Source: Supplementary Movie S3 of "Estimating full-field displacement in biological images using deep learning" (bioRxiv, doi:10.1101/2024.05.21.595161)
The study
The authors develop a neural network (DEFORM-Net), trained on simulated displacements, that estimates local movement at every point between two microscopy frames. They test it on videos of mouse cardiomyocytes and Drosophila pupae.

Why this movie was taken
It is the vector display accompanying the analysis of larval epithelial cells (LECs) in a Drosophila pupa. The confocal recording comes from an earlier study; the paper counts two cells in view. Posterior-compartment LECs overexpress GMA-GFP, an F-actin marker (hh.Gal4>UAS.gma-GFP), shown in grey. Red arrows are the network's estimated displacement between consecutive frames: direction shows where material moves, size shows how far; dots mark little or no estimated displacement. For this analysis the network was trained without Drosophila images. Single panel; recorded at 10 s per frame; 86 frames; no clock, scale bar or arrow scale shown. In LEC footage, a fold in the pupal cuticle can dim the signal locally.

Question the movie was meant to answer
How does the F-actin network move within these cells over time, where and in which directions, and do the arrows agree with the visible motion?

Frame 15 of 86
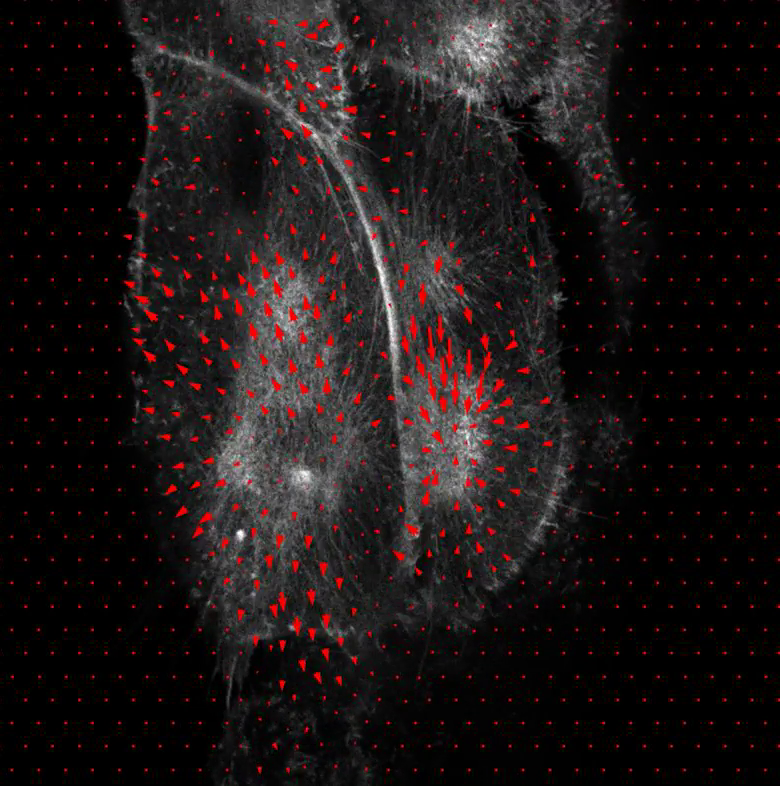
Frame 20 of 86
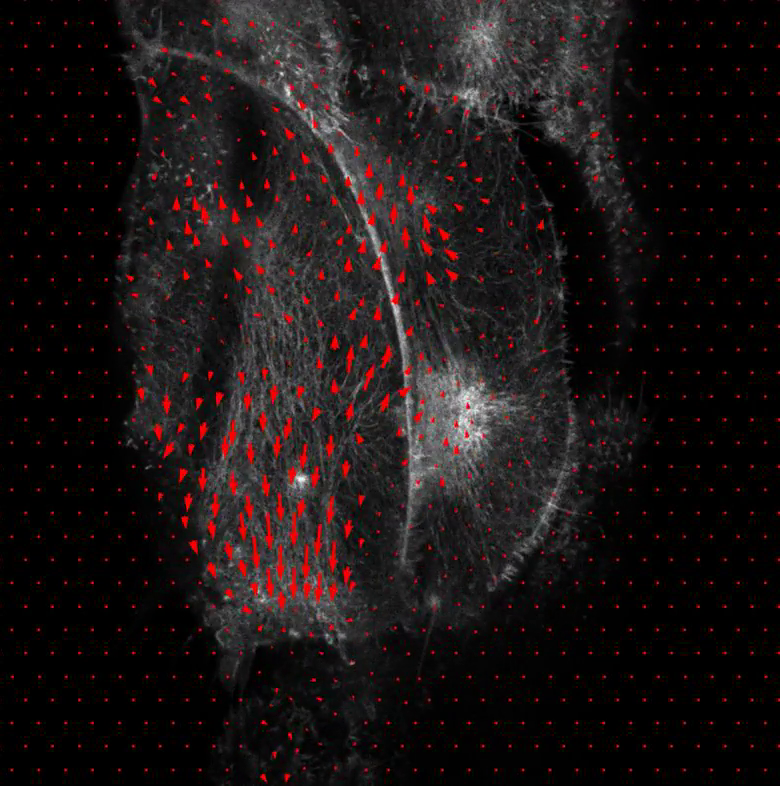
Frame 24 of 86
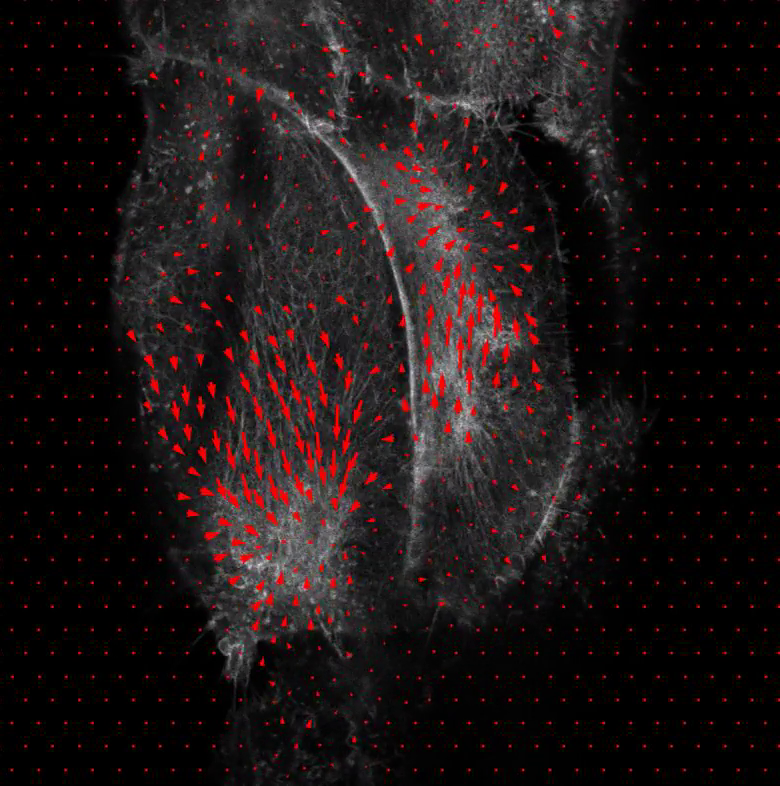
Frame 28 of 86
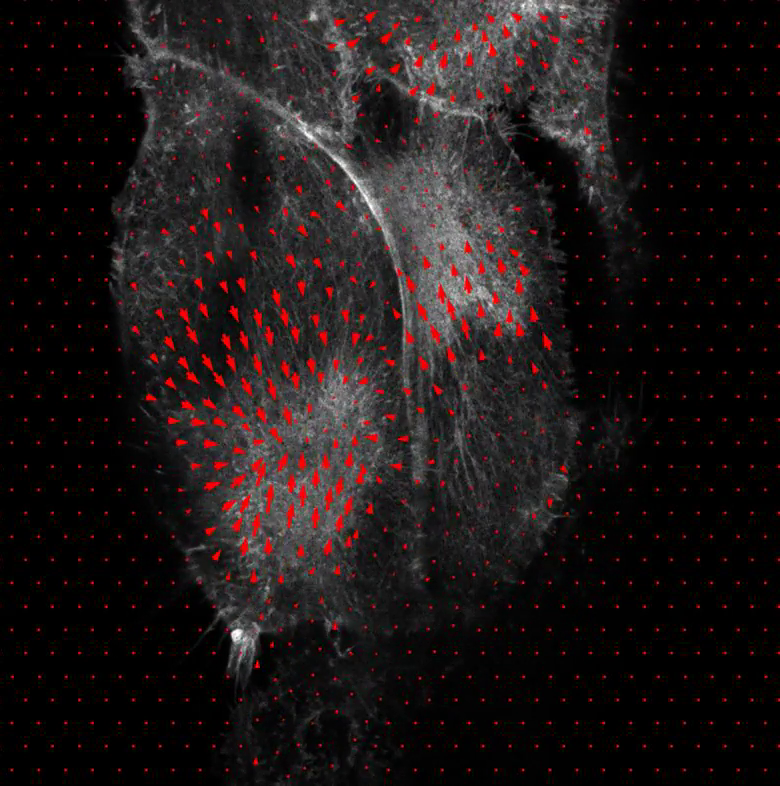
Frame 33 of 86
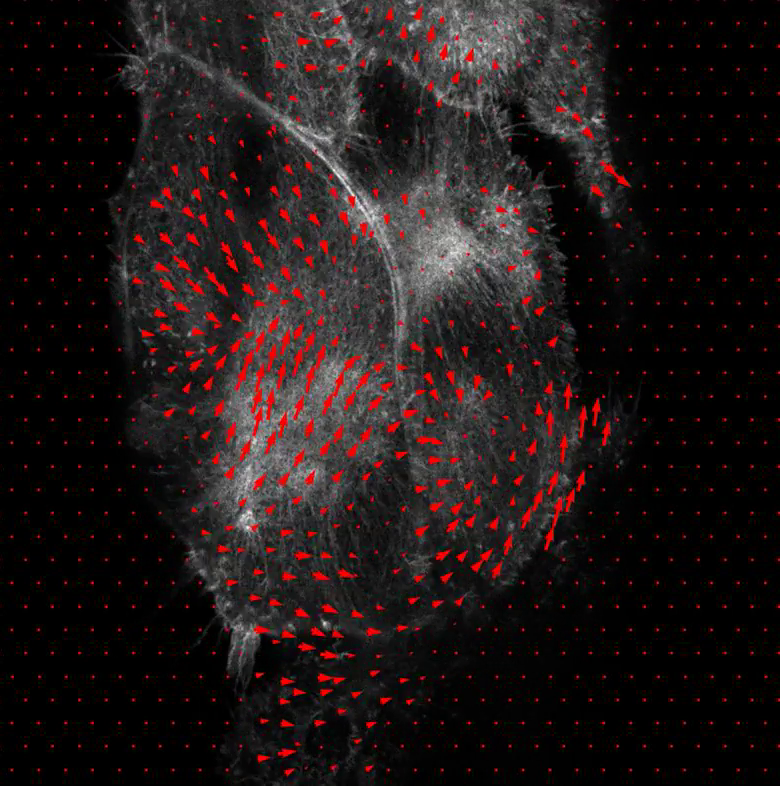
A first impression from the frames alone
A cell beyond the upper border brightens about when each wave reaches that end. Seen: actin beside the three-cell corner is dense around frames 36-40, 54-59 and 76-80. The bundled-side cell's waves are in mid-to-upper cell at about the same times. During the first wave, arrows appear in that outer cell at frame 15. The notes describe this only as a separate contraction. Inference: the wave may pass stress or a signal across the junction, or the two cells may share a similar period by chance. At frames 76-78 the border bends sharply next to the focus, so tension does reach it.

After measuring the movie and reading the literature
Neighbouring cell pulses alongside, but not on arrival
A cell next to one with repeating actin waves also brightens about every 200 seconds, but over four pulses its timing slips from just after the wave nears their shared border to just before it, so the wave's arrival is unlikely to set it off, and four pulses cannot tell whether the two cells are linked at all.

The tests that would settle coupling, cutting the shared border or following many cell pairs for longer, cannot be run on these files. What follows is one pair of cells and four pulses.

The movie follows actin in Drosophila larval epithelial cells. The left cell carries waves that start at its lower end and travel up. A third cell beyond its upper border was noticed to brighten at about the same times.

That cell does pulse, in 4 of 4 events. Its signal peaks at frames 18, 39, 60 and 77, also after normalising to the whole field, and its network converges at 16, 37, 56 and 75. The third peak's height is less safe, since the field jumps at frames 56-58, and the cell is cut by the image edge.

A link to wave arrival fails. Near the upper end the wave passes at 15, 36, 61 and 82, so the neighbour peaks after it in 2 of 4 events and before it in 2 of 4. The wave takes longer each time, 8, 10, 14 and 16 frames over the same distance, while the neighbour keeps a beat of about 20 frames. The border bend at 76-78 did not recur with every pulse in a rough trace. A pair that does not appear to touch, the upper-right cell and the upper left cell, scores higher (phase-locking 0.67) than the claimed pair (0.57).

One relation is tighter: the neighbour contracts 7, 6, 7 and 7 frames before the next wave starts at the far end. It was picked from several positions. With that allowed for, unrelated clocks of the same period match it in 4-41% of simulations, depending on jitter. Some left-right region pairs are also well locked (0.84-0.93), which keeps coupling possible. Against it, in the separate myosin recording touching neighbours look locked in short windows but drift overall (0.36 and 0.32), less than a non-touching pair (0.53).

The source paper plots the left cell's waves in Fig. 6b and shows the outer cell in Figs 2b, 5 and 6b without analysing it. The study that supplied the recordings reports pulses throughout this epithelium with a 180 s period and calls for work on neighbour interactions. Neighbour phase has been analysed in the amnioserosa and ventral furrow.

Verdict: seen, a pulsing neighbour with a similar period; not supported, triggering by wave arrival; untested, cause. Two similar clocks are the likeliest account (about 70%).

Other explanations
1) Wave arrival triggers or pulls on OL each time. About 5%. For: within 3 frames in 3 of 4 events at y=287. Against: OL peaks before arrival in 2 of 4; the bend does not recur with each pulse. Caveat: sign change alone is what 55-56% of random period-matched trains give, so it argues against a trigger, not for any other cause.
2) Phase coupling in another form, e.g. OL tied to wave initiation at the far end. About 20%. For: lag SD 0.5-1.2 frames in 4 of 4 events, post-selection chance 4-41% for convergence; high PLV in three L-R region pairs. Against: post hoc, four cycles, start site farthest from OL, touching OL-OR pair only 0.38, no lock in S5.
3) Brightness artefact (focus or field shift) as main cause. About 5%. For: field-wide jumps. Against: convergence shows 4 of 4 pulses; peaks survive normalisation.
4) Focus position at the cropped edge changes apparent amplitude (kymograph); a contributor, not a cause of timing.

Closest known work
Nearest: PMC7132776 (opened by keyword), source of the recordings: pulsed contractions throughout the LEC epithelium, 180 s period, foci and flows; fluctuations without foci ascribed to pulling or pushing by neighbours; says future work must consider interactions between neighbouring LECs. Left as new: only one neighbour pair's timing, with an inconclusive result.
PMC4656187 (opened by keyword), amnioserosa: classifies neighbour pairs by myosin phase; in-phase neighbours compete, anti-phase neighbours facilitate each other's shape change. Same question, proper pair statistics; different tissue.
PMC4445457 (opened by keyword), ventral furrow: ratcheted pulses have more neighbouring pulses than a randomised null; different tissue.
PMC3174941, PMC5865161, PMC5399299: abstracts only.

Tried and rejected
Withdrawn from my first report: that other touching pairs hold no phase. Only OL-OR (0.38) and upper/upper pairs across time fail; L_mid-R_low and L_up-R_up reach 0.93 and OL-R_low 0.83. OL-R_low lags are -2, -1, -1 and about -7 (last peak read by eye), so the right cell is as plausible a partner for three cycles. Zero-lag r for OL is similar with R_low (0.52) and L_up (0.49). ILK flow failed to calibrate S2 colours (coherence <=0.30). Border ridge trace weak. No truly non-touching control in the main movie beyond OR vs the left cell (PLV 0.67 with L_up, 0.31 L_mid, 0.30 L_low): the 0.67 exceeds OL-L_up (0.57), which counts against an arrival link.

